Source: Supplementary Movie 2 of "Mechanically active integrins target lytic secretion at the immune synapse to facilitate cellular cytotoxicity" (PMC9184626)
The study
The authors use mouse CD8+ cytotoxic T lymphocytes (CTLs) carrying the OT-1 T-cell receptor, which recognises an ovalbumin peptide on the MHC protein H-2Kb (pMHC). They present pMHC and ICAM-1, the ligand of the integrin LFA-1, on cells, beads or patterned glass and measure activation, forces and secretion.

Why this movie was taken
It is part of testing the micropatterned surfaces. Glass was stamped with fluorescent streptavidin spots (grey dots), 2 µm wide in a 10 µm square grid. Here both pMHC and ICAM-1 are loaded on the spots, and the glass between is blocked with BSA ("Dual-spot"). A companion movie shows a control surface with empty spots. CTLs are loaded with the calcium dye Fura-2; its ratio is shown in pseudocolour, cold colours for low and warm for high intracellular calcium. Single panel, 200×. The clock (HH:MM:SS) runs from 0 to 7 min over 22 frames, about 20 s apart if evenly spaced. Scale bar 10 µm.

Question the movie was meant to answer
How does intracellular calcium in the CTLs behave over time on this surface, and does it bear any relation to where the cells are relative to the spots?

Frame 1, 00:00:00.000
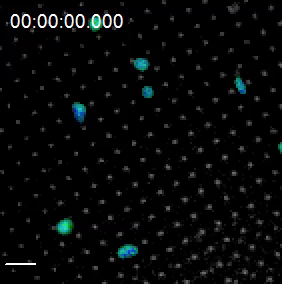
The system is a set of OT-1 cytotoxic T cells landing on glass where their only specific ligands sit in 2 µm islands: pMHC for the T-cell receptor and ICAM-1 for LFA-1. From other work, receptor engagement activates Lck and ZAP-70, and through LAT it activates PLCγ1. The IP3 this makes empties the ER calcium store, and STIM1 then opens Orai1 channels so that calcium enters and stays high. This calcium supports NFAT activation and lytic granule release, while LFA-1 anchors the cell and strengthens the contact. Because each island is smaller than a cell and the BSA between islands offers no specific ligand, a CTL has to find a spot before it can signal, so the timing and place of each Fura-2 rise can be compared with spot contact.

At the start, the CTLs are near resting calcium, with low ratios in about eight scattered cells. The rounded lower-left cell and the one near the top edge are modestly higher, perhaps from early signalling or ordinary baseline variation. The ratio is not even inside each cell: the elongated left cell and the bottom cell each contain a lower patch, probably uneven dye rather than a calcium gradient. Most cells are compact, and a few are elongated, which may mean they are already crawling. Some abut a spot while still low, and the grid places a hidden spot beneath several, so overlap alone has not triggered them yet. The dye does not outline thin protrusions.

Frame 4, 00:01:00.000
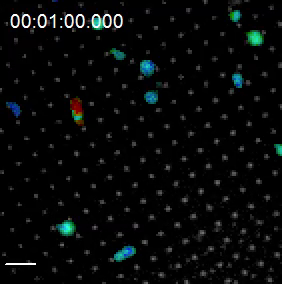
One CTL has now fired a strong calcium response. The elongated cell at left, low at the start and only slightly raised at 40 s, reaches a high Fura-2 ratio by 1 min. A jump this abrupt fits store release followed by Orai1 influx, though the ratio cannot separate them. The cell lengthened until its lower tip reached the edge of a spot, and the grid places another spot beneath its body from the start, at first near one side and then deeper under it. So the rise could reflect new contact, or a delay of a minute while signalling from the hidden spot built to threshold. The low-ratio patch in its lower half was already its lowest region before the rise, so it is probably uneven dye or ratio processing rather than a new calcium gradient.

Several low cells, including the upper of the central pair, lie in gaps between spots. The lower of that pair and the elongated bottom cell cover spots yet remain low, so overlap alone is insufficient. Newcomers, probably settling from suspension, show low to modest ratios. The lower-left cell's modest signal has not progressed.

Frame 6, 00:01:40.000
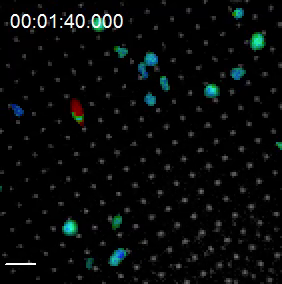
The responding CTL is now holding its calcium high: its Fura-2 ratio stays near the top of the range from 1:00 to 1:40. A plateau of this length fits continued Orai1 influx better than a single brief store release. The cell has also stayed put, its hidden spot still beneath the body and its lower tip still near the next, which is consistent with LFA-1 adhesion and the TCR "stop signal" known from other work; Orai1 calcium episodes also coincide with pauses in crawling human T cells (PMC5747518). The low-ratio patch persists in its lower half throughout. Free calcium should even out within seconds, so this supports uneven dye or ratio processing.

No other cell has fired. More CTLs have appeared, probably settling from suspension, with low to modest ratios. One in the central group now covers a spot that was visible at 1:00 and has elongated, yet remains low. It may still be building TCR contact or integrating signal. The round central cell has drifted until its spot lies near its edge. The upper central and right-hand low cells shift by a few micrometres, suggesting weak anchorage.

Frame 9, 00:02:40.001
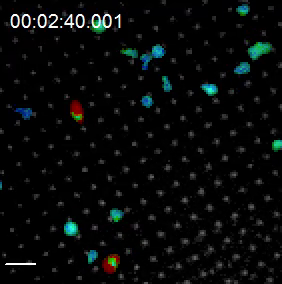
A second CTL has now fired, and it settled over its spot first. At 1:40 the low, elongated bottom cell lay with one end at a visible spot and the other over a position where the grid implies a hidden one. It withdrew from the visible spot, shortened and was centred on the hidden one by 2:20 with calcium still low, then reached a high Fura-2 ratio by 2:40. This order suggests that TCR signalling built to threshold after arrest or better alignment, though the earlier overlap means contact time could also explain the delay.

The first responder stays high although its lower tip has retracted slightly from the neighbouring spot, which favours the hidden spot beneath its body as the source of sustained signalling.

Several non-responders still move or change shape: the far-left low cell advances between spots, while the upper-right cell extends until it reaches another spot without a strong rise. They are probably still searching, or touching ligand too briefly or weakly.

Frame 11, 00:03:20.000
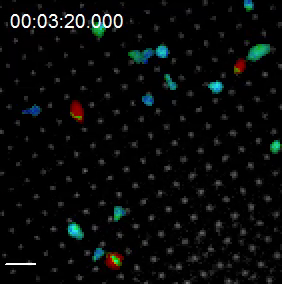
A third CTL has now fired, and this rise was caught in steps. The smaller of the two upper-right cells had a low Fura-2 ratio at 2:40, an intermediate one at 3:00 and a high one by 3:20. The grid places a hidden spot under one edge of it from about 2:00. The spot was still near that edge, and the cell still elongated, when calcium began to rise at 3:00; it was centred on the spot only at 3:20. So here the rise began before the cell centred, and the move may be partly a consequence of signalling: calcium and TCR signals probably weaken the crawling machinery and draw the cell onto the contact, which would then reinforce it. In the second responder the order was the reverse.

The first two responders stay high and keep covering their inferred spots, consistent with sustained influx.

The other cells show that touching ligand is not enough. The low cell just below the new responder slid off a spot it had partly covered. The far-left cell has just reached a spot, and the lower-left cell now extends over one, with no strong rise in either. The larger neighbour also overlaps an inferred spot, though only near its margin, at modest calcium.

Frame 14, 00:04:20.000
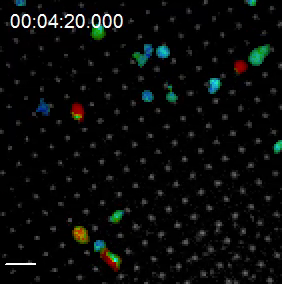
A fourth CTL, the lower-left cell, is now starting to flux calcium, and here movement came first. At 3:20 it bridged the edge of a visible spot and the inferred position of another. It then slid off the visible spot while its Fura-2 ratio stayed low. Between 4:00 and 4:20, after about a minute over the hidden spot, it rose to an intermediate-to-high ratio. This strengthens the link between settling over a spot and firing, although accumulated contact time could set the delay. The cell beneath the clock may be following the same course: it has crept from one spot onto the next, which was still visible at 3:20, and its ratio is edging up.

The earlier responders stay high over their inferred spots. The third is now rounded, but the second elongates from that site while its calcium stays high, so sustained signalling does not freeze cell shape. It is probably probing while LFA-1 and TCR hold the contact.

Among the non-responders, the small cell right of centre leaves one spot, which it had covered for over a minute without firing, and reaches the next, trailing a thin tail, with only modest calcium. The far-left cell spans the gap between two spots, touching their edges, and remains low. Brief or peripheral contact is probably too weak.

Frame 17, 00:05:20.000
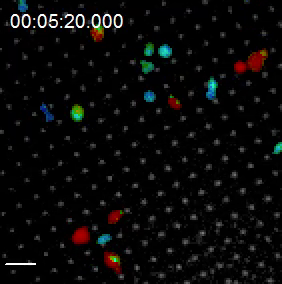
The population has moved into a burst of activation: four more CTLs have reached high Fura-2 ratios, and the lower-left cell completed its rise by 4:40. The small cell right of centre withdrew its trailing tail from the spot behind and settled over the next at modest calcium, then fired between 5:00 and 5:20 while still oval, about a minute after reaching that spot. Arrival came first, but rounding did not. Its larger upper-right neighbour climbed steadily over a minute above a spot that had moved from its margin to well beneath it by 4:20, which favours gradual accumulation of TCR signal. The cell beneath the clock also climbed in steps over about a minute as it moved further over its new spot. The elongated lower cell fired as one end slid over a spot, its other tip at most touching the edge of a visible one, so centring is not essential.

The first responder began to lose calcium between 4:20 and 4:40 and has fallen to an intermediate ratio without leaving its site. Probably Orai1 influx has weakened or calcium pumps now dominate, so contact does not guarantee a permanent plateau.

The round central cell remains low over an inferred spot, and the far-left cell keeps searching, still low.

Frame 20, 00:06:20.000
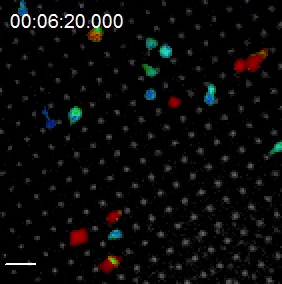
The burst has paused: no further CTL fires, and the responders now diverge. The first responder keeps falling, from an intermediate to a low-to-modest Fura-2 ratio, while still covering its inferred spot. This gradual drop without departure strengthens the case for signal attenuation. Weaker TCR output, Orai1 inactivation (calcium-bound calmodulin can dissociate STIM1 from Orai1, PMC5648805) or increased calcium clearance by pumps could explain it; Fura-2 cannot separate them.

The other responders stay largely high, though the cell beneath the clock has become patchier. The small cell right of centre rounds up over its spot, after its calcium rise, and the lower-left cell stays centred on its own. The bottommost cell withdraws from one neighbouring spot and extends to another while keeping its body over the spot between them, suggesting that one anchored contact sustains influx while actin-driven protrusions probe.

Among the non-responders, the low cell in the lower group crawls from one spot to the next without firing, so its contacts were probably too brief. However, the round central cell has now been over its inferred spot for about two minutes, longer than most responders needed, and is still low, so even stable overlap is insufficient; it may lack productive TCR contact or responsiveness.

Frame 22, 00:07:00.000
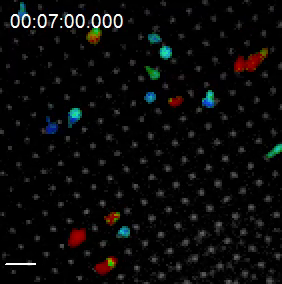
The calcium responses are being sustained in most activated CTLs but have shut down in the first: it has now fallen to a low Fura-2 ratio without leaving its inferred spot. That makes loss of contact the less likely cause, though a weaker TCR contact beneath a stationary cell would be hidden. Of the other seven responders, each still over a spot, five remain clearly high. The cell beneath the clock is slipping to a mixed, intermediate ratio, and the elongated one in the lower group is patchier, perhaps early attenuation or ratio noise.

No new cell fires, and the low cells keep searching. The low cell in the lower group slides most of its body off an inferred spot. The far-left cell retracts its tail while moving between spots, and the right-edge cell extends a tip onto one. The two-lobed cell at right withdraws from a spot.

Over seven minutes, every CTL held a spot beneath its body while its calcium was high, whereas low cells overlapped spots little more often than a randomly shifted grid would give. Coverage alone does not ensure the response: the round central cell never fires, and the first responder did not stay high.

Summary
OT-1 CTLs land on glass whose only specific ligands, pMHC for the TCR and ICAM-1 for LFA-1, sit in 2 µm islands. From other work, engaged TCR drives PLCγ1, ER calcium release and Orai1 influx, while LFA-1 anchors the cell.

At 0:00 the CTLs had low to modest Fura-2 ratios. They then fired one by one: the left cell by 1:00, the bottom cell by 2:40, the smaller upper-right cell by 3:20 and the lower-left cell between 4:00 and 4:40. Four more had fired by 5:20. Most rises reached a high ratio within 20–60 s and then lasted, probably through Orai1 influx; the cell beneath the clock climbed more slowly. At 7:00 five of the eight responders were clearly high, one was patchy and the one beneath the clock had slipped to a mixed ratio. The first responder had declined from about 4:20–4:40 and was low by 7:00. About nine other CTLs stayed low, and several kept moving between spots.

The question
Largely answered. Calcium rises asynchronously, mostly stays high, and is tied to the spots. Whenever a cell that could be outlined singly was high, a spot lay clearly beneath its body (60 of 60 cell-frames, against 43% if the grid is shifted at random). Low cells did so in 32%, against 27% by chance. These frames come from only eight responders, so they are not independent. On the empty-spot control, none of about 28 CTLs rose to a high ratio in seven minutes; one cell was high throughout while crawling. The control lacks both ligands, so it shows that ligand is needed, not that pMHC alone is.

Coverage is not sufficient: the round central cell and, late on, the first responder were low over inferred spots. Contact itself is not imaged. By the printed scale bar the spots lie about 6 µm apart, not 10, and the largest round cells are about 6 µm wide, small for CTLs; a 10 µm grid would make them about 10 µm. I therefore compare cells with the grid.

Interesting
1. Firing followed arrival with a delay. In six cells about 40–80 s passed between a spot coming under the body and a high ratio; the first cell took at least 60 s and the large upper-right cell over two minutes. Staged recruitment of ZAP-70 and then GRB2 to TCR clusters, each lagging by about 12–17 s in primary human T cells (PMC6336795), may account for part of this. The order with centring varied: the bottom cell centred first, the third began to rise before it centred, and the small cell right of centre rounded up only after firing. Five separable responders moved roughly two- to fivefold less after firing. Faster imaging with contact microscopy, and pMHC-only and ICAM-only spots, would test what sets the delay.

2. The first responder lost its calcium signal between about 4:20 and 7:00 while staying over its inferred site. The fall is clear, but its cause is a guess: weaker TCR signalling, Orai1 inactivation or faster pumping. Interference reflection or TIRF imaging of the contact with Fura-2, then thapsigargin to test whether Orai1 can still conduct, would help separate these.

3. The round central CTL never fired. It covered its spot early, drifted to the spot's edge from about 1:20 to 4:00, then lay over it for nearly three minutes, longer than most responders needed. It may be unresponsive, lack productive TCR contact or sit on a poorly loaded spot. Labelled pMHC, contact imaging and ionomycin at the end would test this.

4. Sustained calcium did not freeze shape: the bottom responder stayed high while extending toward and withdrawing from neighbouring spots (3:20–7:00). One anchored contact may sustain signalling while actin protrusions probe. I am fairly sure of the behaviour, but its role is speculative. LifeAct with TCR imaging, plus Arp2/3 inhibition after firing, would test it.

